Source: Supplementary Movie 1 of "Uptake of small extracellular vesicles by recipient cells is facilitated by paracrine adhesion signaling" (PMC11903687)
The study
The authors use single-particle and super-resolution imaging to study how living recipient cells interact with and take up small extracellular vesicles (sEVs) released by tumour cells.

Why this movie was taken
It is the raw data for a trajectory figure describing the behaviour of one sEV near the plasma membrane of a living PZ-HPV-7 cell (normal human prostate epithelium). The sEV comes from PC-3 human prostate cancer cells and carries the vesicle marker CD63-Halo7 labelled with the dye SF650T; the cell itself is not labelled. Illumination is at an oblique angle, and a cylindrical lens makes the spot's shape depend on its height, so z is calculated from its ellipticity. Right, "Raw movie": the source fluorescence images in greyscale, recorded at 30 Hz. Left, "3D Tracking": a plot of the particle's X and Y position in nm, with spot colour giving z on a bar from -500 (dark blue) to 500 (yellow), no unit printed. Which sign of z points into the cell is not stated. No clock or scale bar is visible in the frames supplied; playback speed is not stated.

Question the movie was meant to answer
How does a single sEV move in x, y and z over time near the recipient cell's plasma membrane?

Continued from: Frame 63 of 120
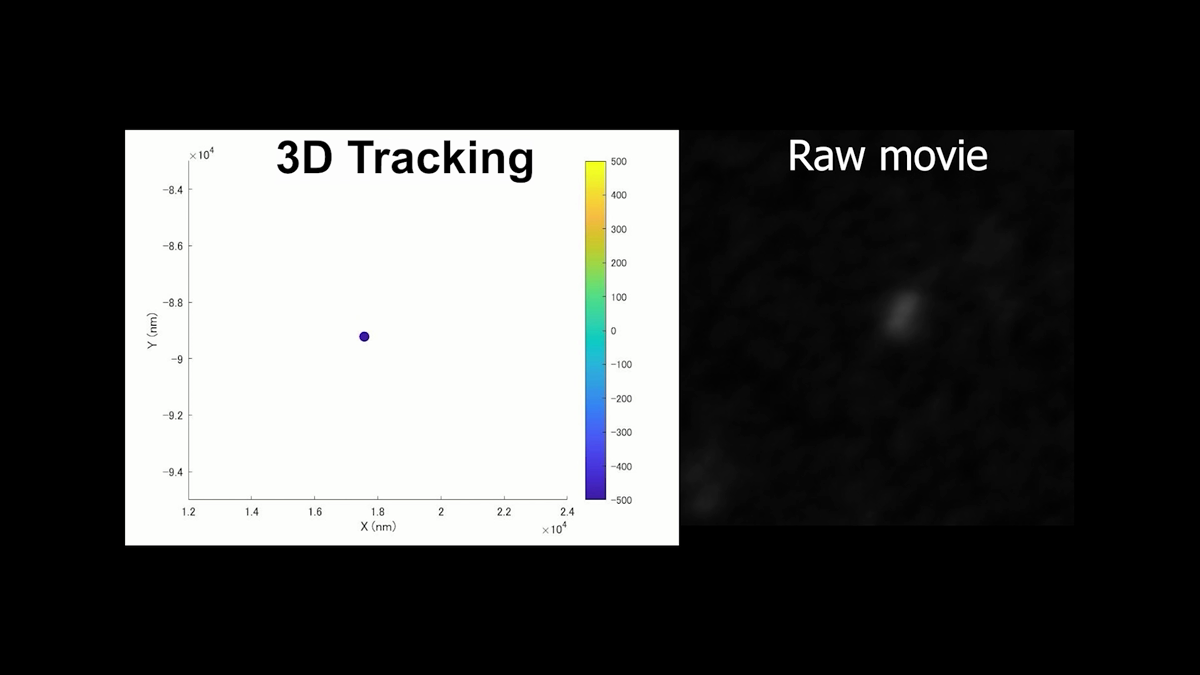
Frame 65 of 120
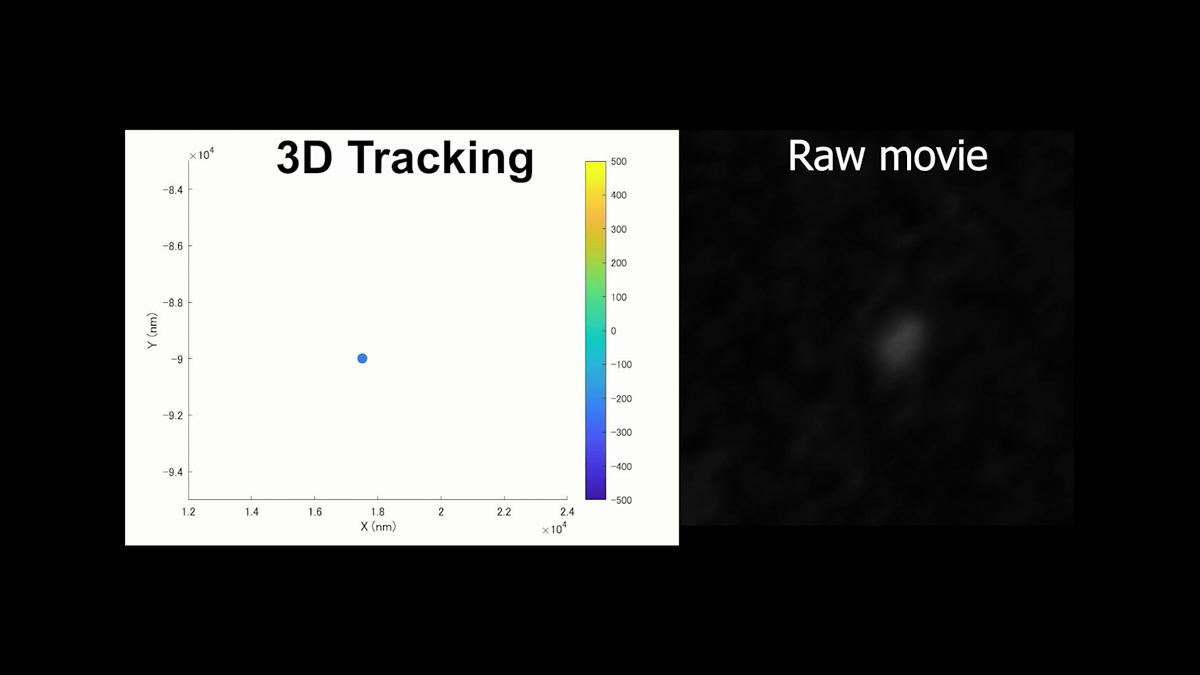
The vesicle keeps wandering near the prostate cell and is not held at its far height. The track moves about 0.3 µm and then 0.6 µm, mostly along y, continuing the direction of its last movement. If these are 33 ms exposures, such steps fit diffusion a few-fold slower than for a free 100 nm particle, although two steps define it poorly. Membrane-bound CD63 vesicles or endosomes would usually move far less per exposure, so this stretch argues against capture.

Its z stays near -500 and then jumps to about -250, ending the third visit to that end without loss of the vesicle. This reversal weakens uptake as an explanation, but the CD63-Halo7 spot is still broad and tilted, so the rise is not yet confirmed. The spot makes a large shift before a small one, as expected if the images lag the track by one frame.

A small spot elsewhere appears in one frame only, so it is a passing vesicle or noise.

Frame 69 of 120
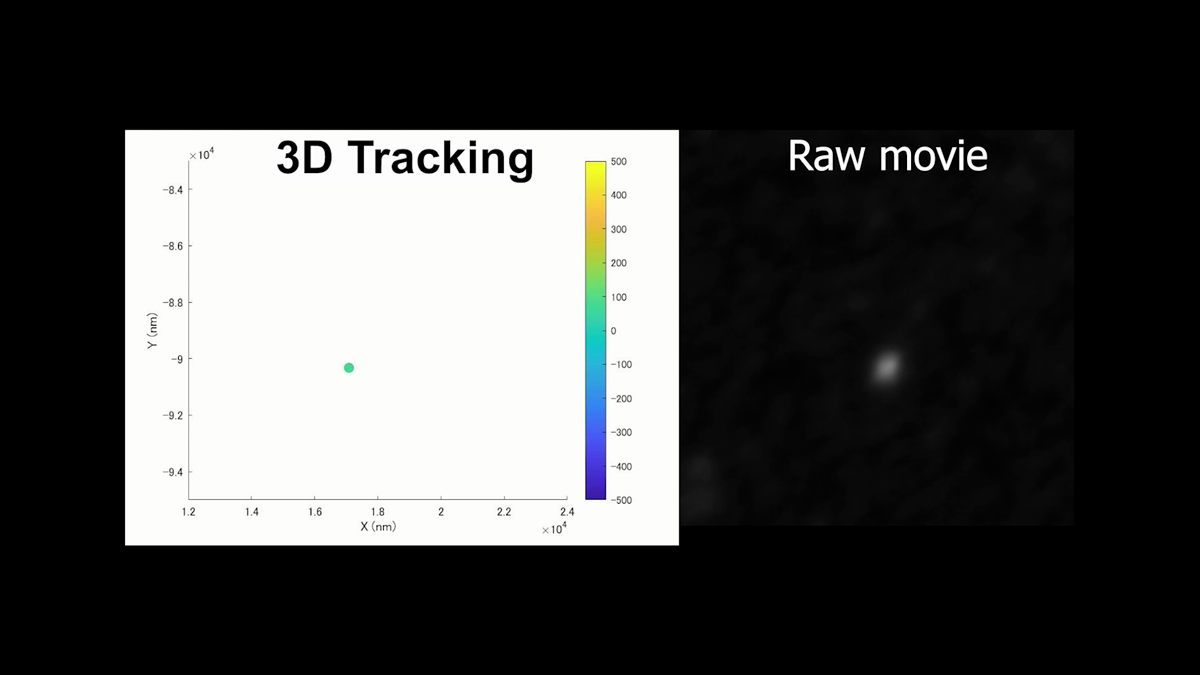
The vesicle briefly stops moving sideways while it comes back into focus, then moves off again, so the prostate cell has still not captured it. The track shows almost no xy movement for two steps, then two of about 0.25 µm in roughly the same direction. The CD63-Halo7 spot pauses and then shifts one frame later, matching the offset proposed earlier.

Meanwhile z rises from about -250 to near 0 during the pause, then levels off at about +70. The spot becomes smaller and brighter, so the rise I called unconfirmed is now well supported, and the third visit to the -500 end was not uptake.

Movement in z without movement in xy would be odd for a vesicle fixed to one point. It could be a short slide along a steep part of the membrane, but a chance stretch of slow diffusion is equally possible over two steps.

The distant corner haze stays visible in successive frames, favouring a persistent defocused source such as a bound vesicle or cell autofluorescence.

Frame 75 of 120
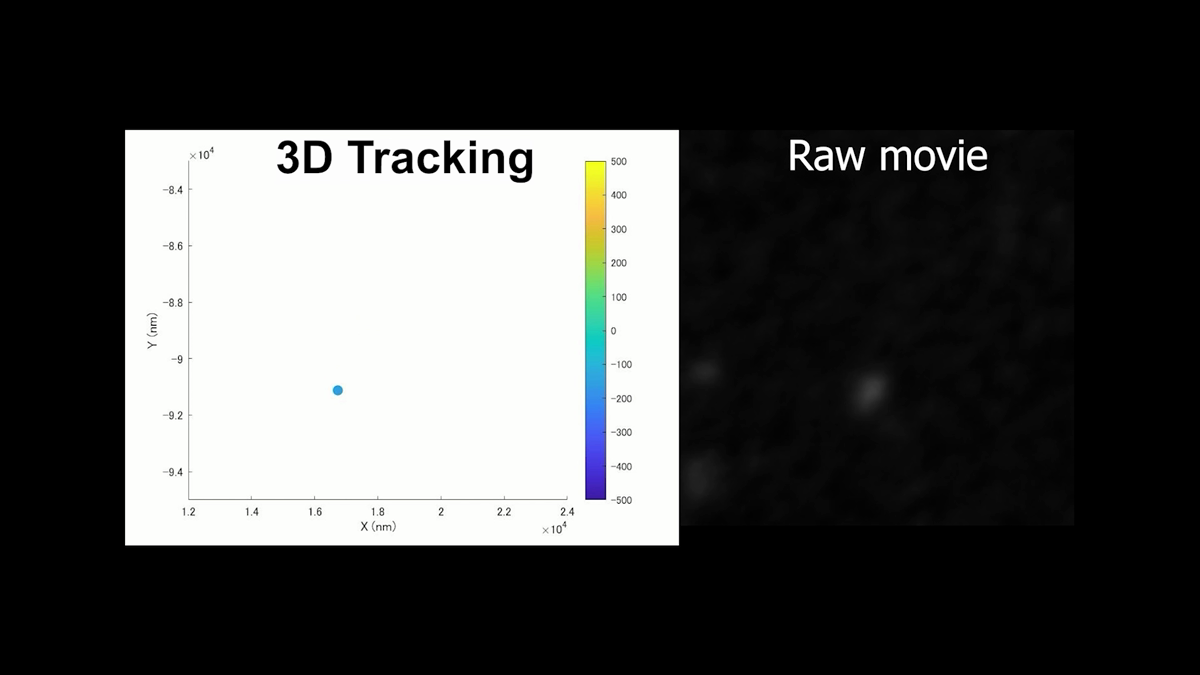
The vesicle slows beside the prostate cell but is not captured. After one step of about 0.3 µm it barely moves for two, then resumes in steps of about 0.2 µm, with the CD63-Halo7 spot making the same pause and restart one frame later. At 33 ms per exposure, diffusion is now over ten times slower than for a free 100 nm particle, consistent with drag or short weak contacts in the glycocalyx.

The steps mostly keep one heading, adding up to about 0.9 µm in six frames, and it is the heading of the whole track: the vesicle is now nearly 8 µm from its first position, about three times what a random walk of its steps would typically give. Chance alone is therefore an unlikely explanation, and a drift such as local fluid flow is probably added to its diffusion, since 4–5 µm per second is fast for motors.

Its z drops from about +70 to -150 and stays near there, apart from one frame near +80. The spot dims, consistent with the drop, but the single excursion could be fitting error. None of this shows uptake. The distant haze persists, while a new small spot needs another frame to judge.

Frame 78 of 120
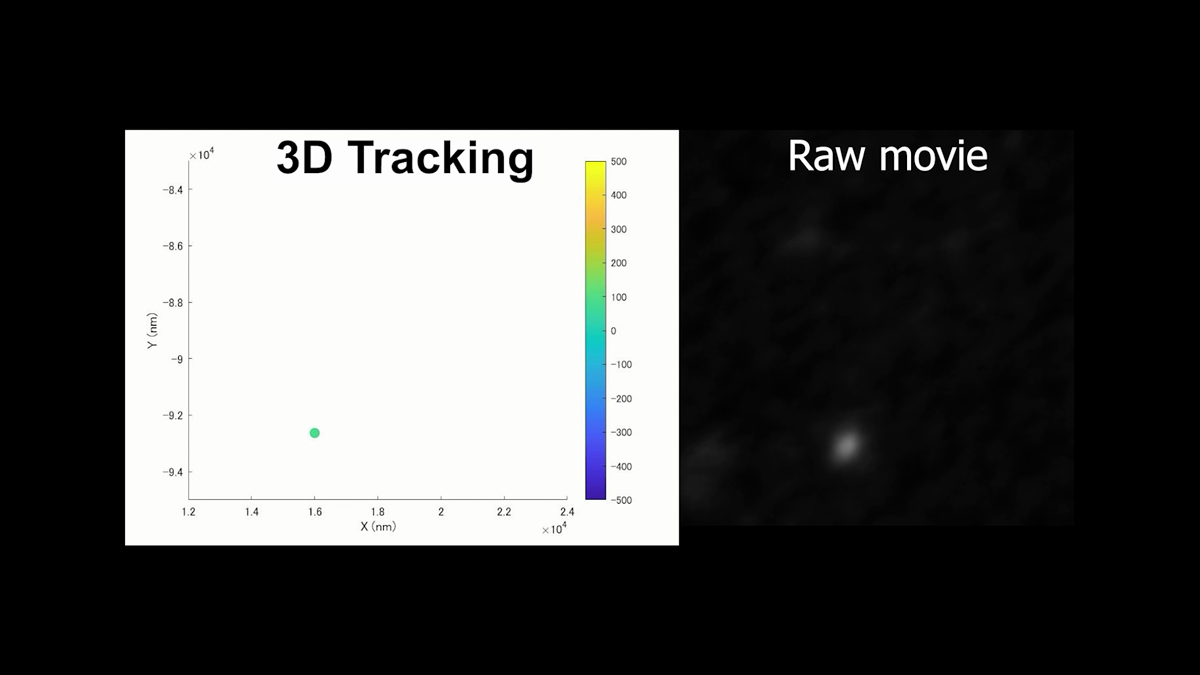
The vesicle breaks away from its slow stretch in one leap of about 1.35 µm, the largest so far, so the drag or weak contact I proposed did not hold it. After a step of about 0.3 µm comes the leap, then under 0.1 µm. The raw CD63-Halo7 spot makes the same leap one frame later, so it is not a tracking error. In a 33 ms exposure, a free 100 nm particle would go that far only occasionally; membrane-bound motion is unlikely for this step. The final small step is too short to show binding.

Its z rises from about -150 to +90 as the spot becomes more compact and brighter, supporting a return to focus.

The new small spot is probably a second vesicle crossing the field at about 1.8 µm per frame, localised once near +500. That is fast even for free diffusion, so it may be smaller, or several particles. It moves opposite in y to the tracked vesicle, which weakens my suggestion of shared fluid flow.

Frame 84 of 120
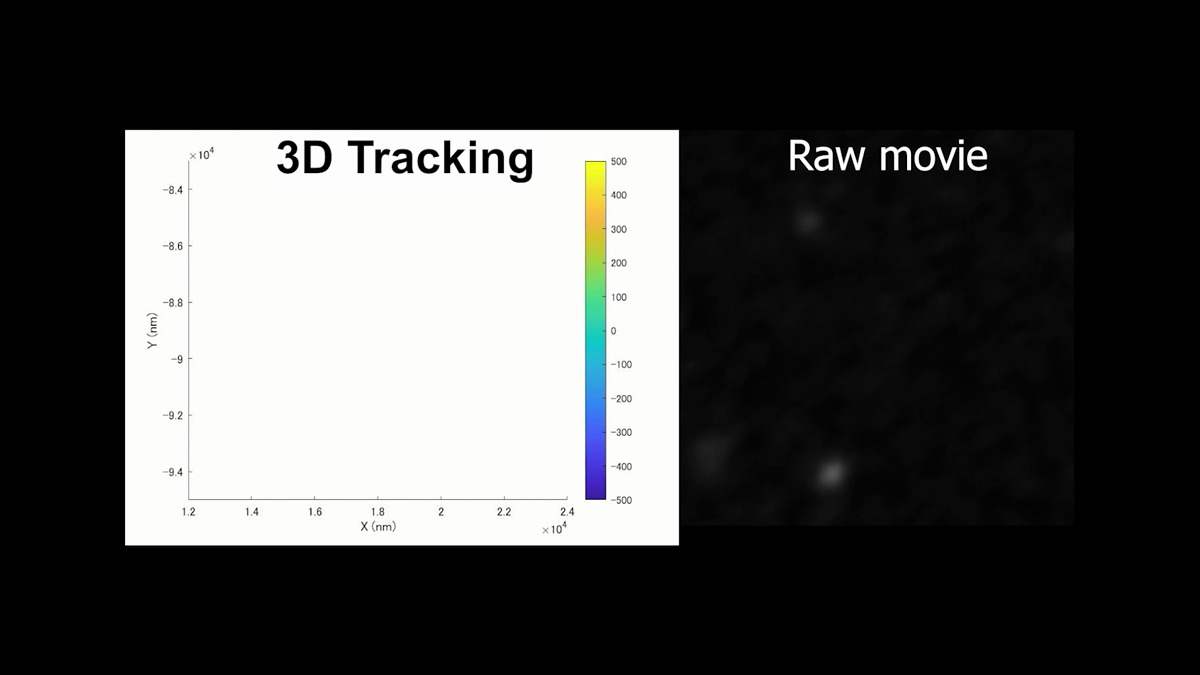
The PC-3 vesicle lingers beside the prostate cell after its leap, then moves off again, so this contact, if any, also failed to capture it. For about four frames it makes steps of up to about 0.25 µm, then shifts roughly 0.65 µm between the last two localisations. The CD63-Halo7 spot makes a similar late jump one frame afterwards, so the move is real. Alternating slow and fast stretches still fit hindered diffusion, with or without brief weak contacts.

Its z rises from about +70 to about +370, the highest so far, then falls to about +130 as the spot dims: wandering in height rather than docking at a fixed depth. The track is blank twice, but the vesicle is still visible, so these gaps are failed or omitted localisations, not fusion or departure.

A second faint spot far from it now persists with little movement, possibly a bound vesicle. The fast "crossing vesicle" I proposed may therefore have been several particles, or one that slowed there.

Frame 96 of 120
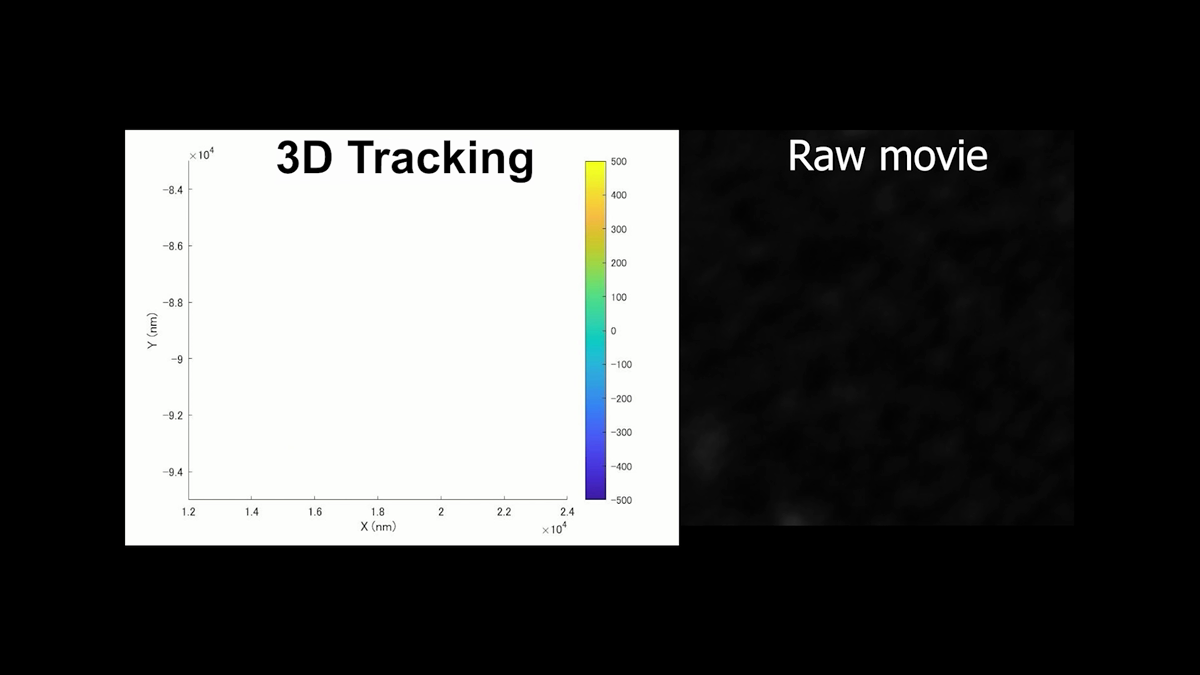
The vesicle goes through another slow, then fast stretch beside the prostate cell and is carried to the edge of the imaged region rather than captured. For about eight frames its CD63-Halo7 spot stays compact but dimmer than before, shifting only about 0.5 µm net. That is over ten times slower than free diffusion, and at about 0.25 s it makes weak contact with the membrane or glycocalyx plausible. It then moves about 0.7 µm per exposure for two exposures, dims further, and ends cut off by the field edge, as hindered diffusion and drift after release could produce.

The plot is mostly blank while the spot remains visible, but one position returns at frame 89 with z near +220. The blanks are therefore missed localisations of a fading vesicle, not fusion or uptake, and its height has not returned to the -500 end. Total signal is about one third of its early level; dye bleaching or departure from the illuminated layer could cause that.

The second spot drifts by about half a micrometre, brightens, then is lost abruptly between frames 91 and 92, so my suggestion that it was bound is weakened; it left focus or bleached. The corner haze remains and creeps along y, opposite to the tracked vesicle.

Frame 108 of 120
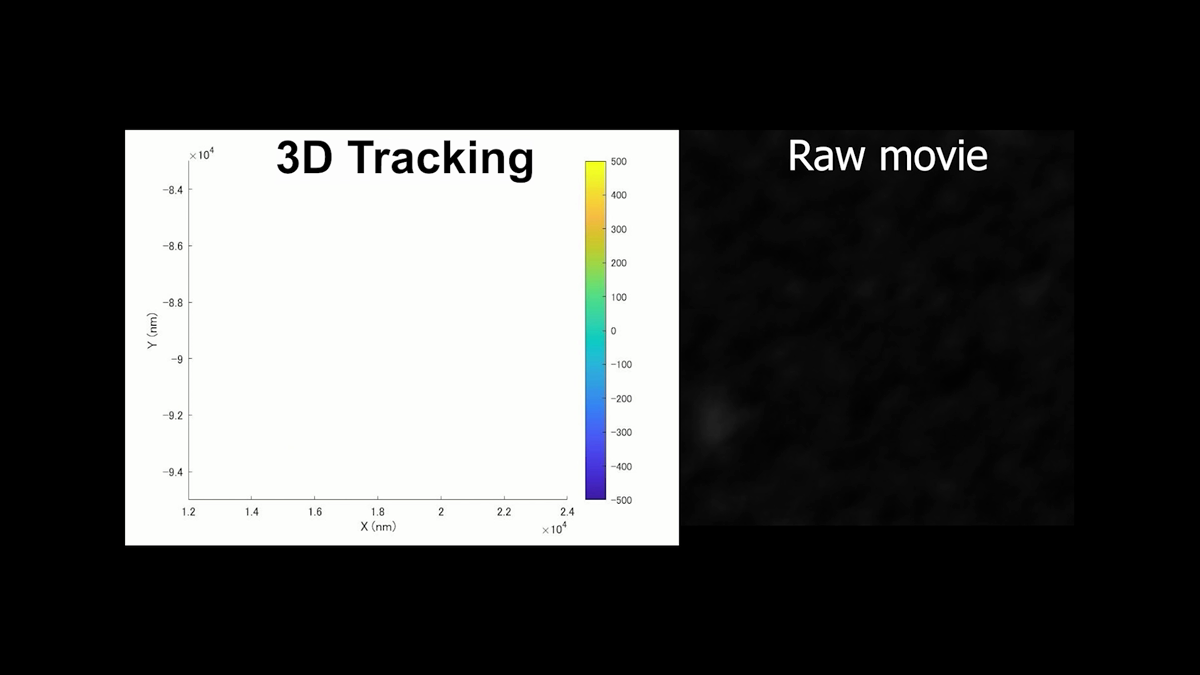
The tracked PC-3 vesicle has left the observed patch of the prostate cell: its CD63-Halo7 spot, already cut off by the field edge, is gone two frames later and does not return over the next ten. Since it was moving fast toward that edge, sideways escape is the simplest explanation. Its dimming, by defocus or bleaching, may have contributed, and what happened beyond the edge, including later binding or uptake, is unknown. No in-focus vesicle stays behind, so the slow stretches seen earlier did not end in stable capture within this field.

The remaining haze becomes somewhat brighter, its centre shifts by roughly 0.7 µm, mainly late in the interval, and the tracker localises it once, at frame 107, near the -500 end. It is therefore a mobile, out-of-focus particle and has been moving the same way since it came in at the corner, about 2.7 µm so far at a mean near 1.5 µm per second. It is probably another vesicle, free or inside an endosome, though autofluorescent material carried in the cell would look similar, and so blurred a centre is poorly defined.

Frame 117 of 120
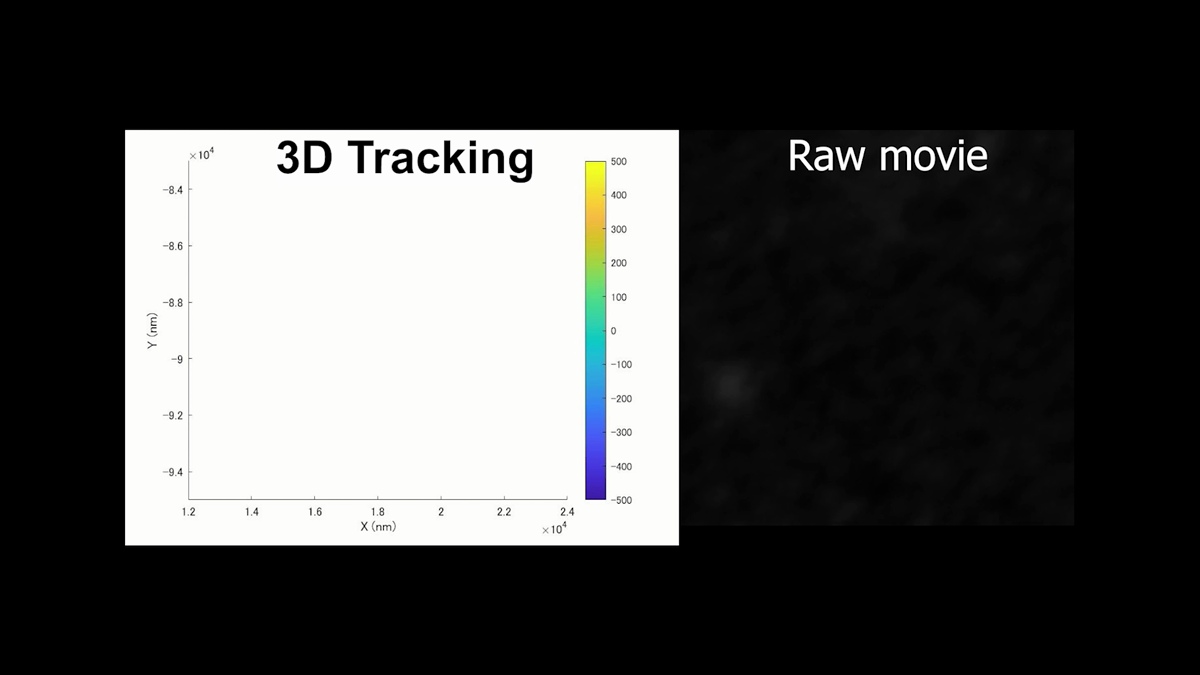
The second, out-of-focus particle, probably another PC-3 vesicle, keeps drifting beside the prostate cell. Its haze moves roughly 1.2 µm in nine frames, slowly at first and mostly in the last four. It dims around frame 114, then becomes brighter and more compact, suggesting it may be moving closer to focus, though no new height is plotted for it.

The net speed here is about 4 µm per second, fast for motor-driven transport, but so broad a centre makes each step uncertain. Over its whole visible course it has gone about 3.7 µm the same way at a mean near 1.5 µm per second, which fast transport of an endosome along microtubules could match, as could local flow acting on a free vesicle or cluster. A path this long and one-way is hard to explain by chance alone.

The tracked vesicle does not reappear and no new localisation is plotted, so its fate beyond the field remains unknown. This haze was already visible while that vesicle was being tracked, so it is a separate source.

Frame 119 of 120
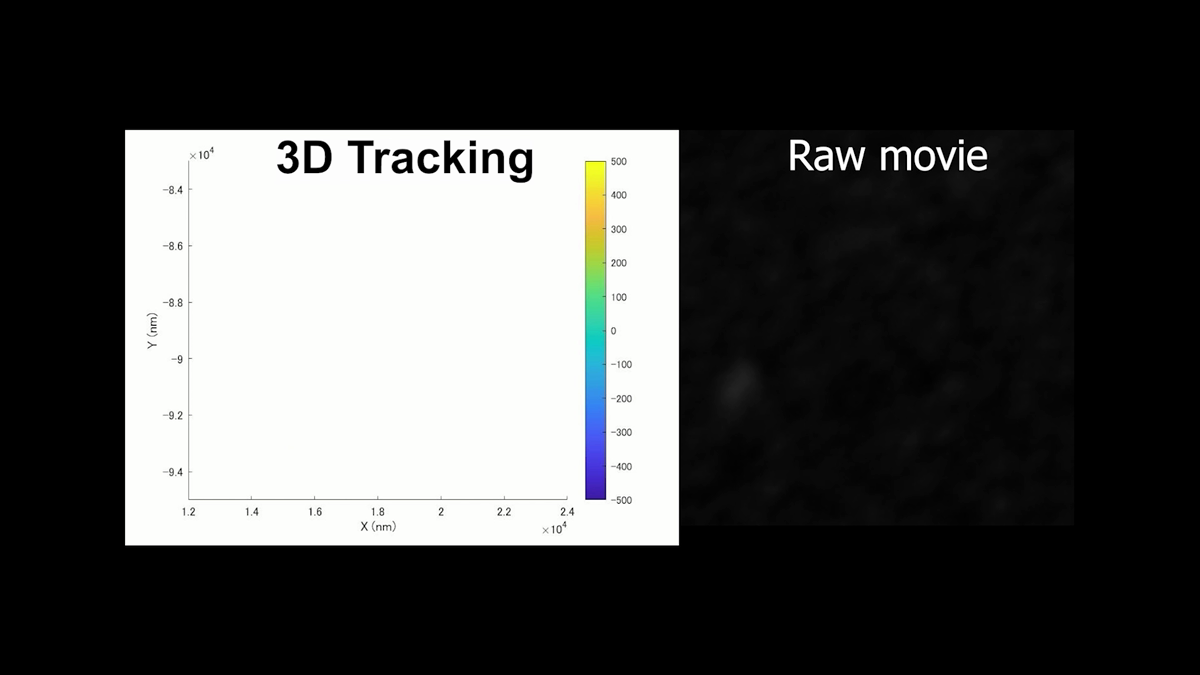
The second particle, probably another PC-3 vesicle, almost stops moving sideways beside the prostate cell. Its blurred centre shifts only about 0.2 µm in two frames, which is within the uncertainty for so broad a spot. At its long-term mean of about 1.5 µm per second it would have moved only about 0.1 µm, so this pause does not argue against a steady drift; it only shows that the faster last burst was short. About 0.07 s cannot show binding.

Its signal dims and stretches along y, then partly recovers as a tilted oval. Through the cylindrical lens this suggests a change in height, but noise or movement during the exposure could contribute. The approach to focus I suggested is therefore not established.

The tracked vesicle remains absent and nothing new is localised. This movie thus shows one vesicle wandering and drifting in x, y and z with brief slow stretches, but no stable capture, fusion or uptake within view.

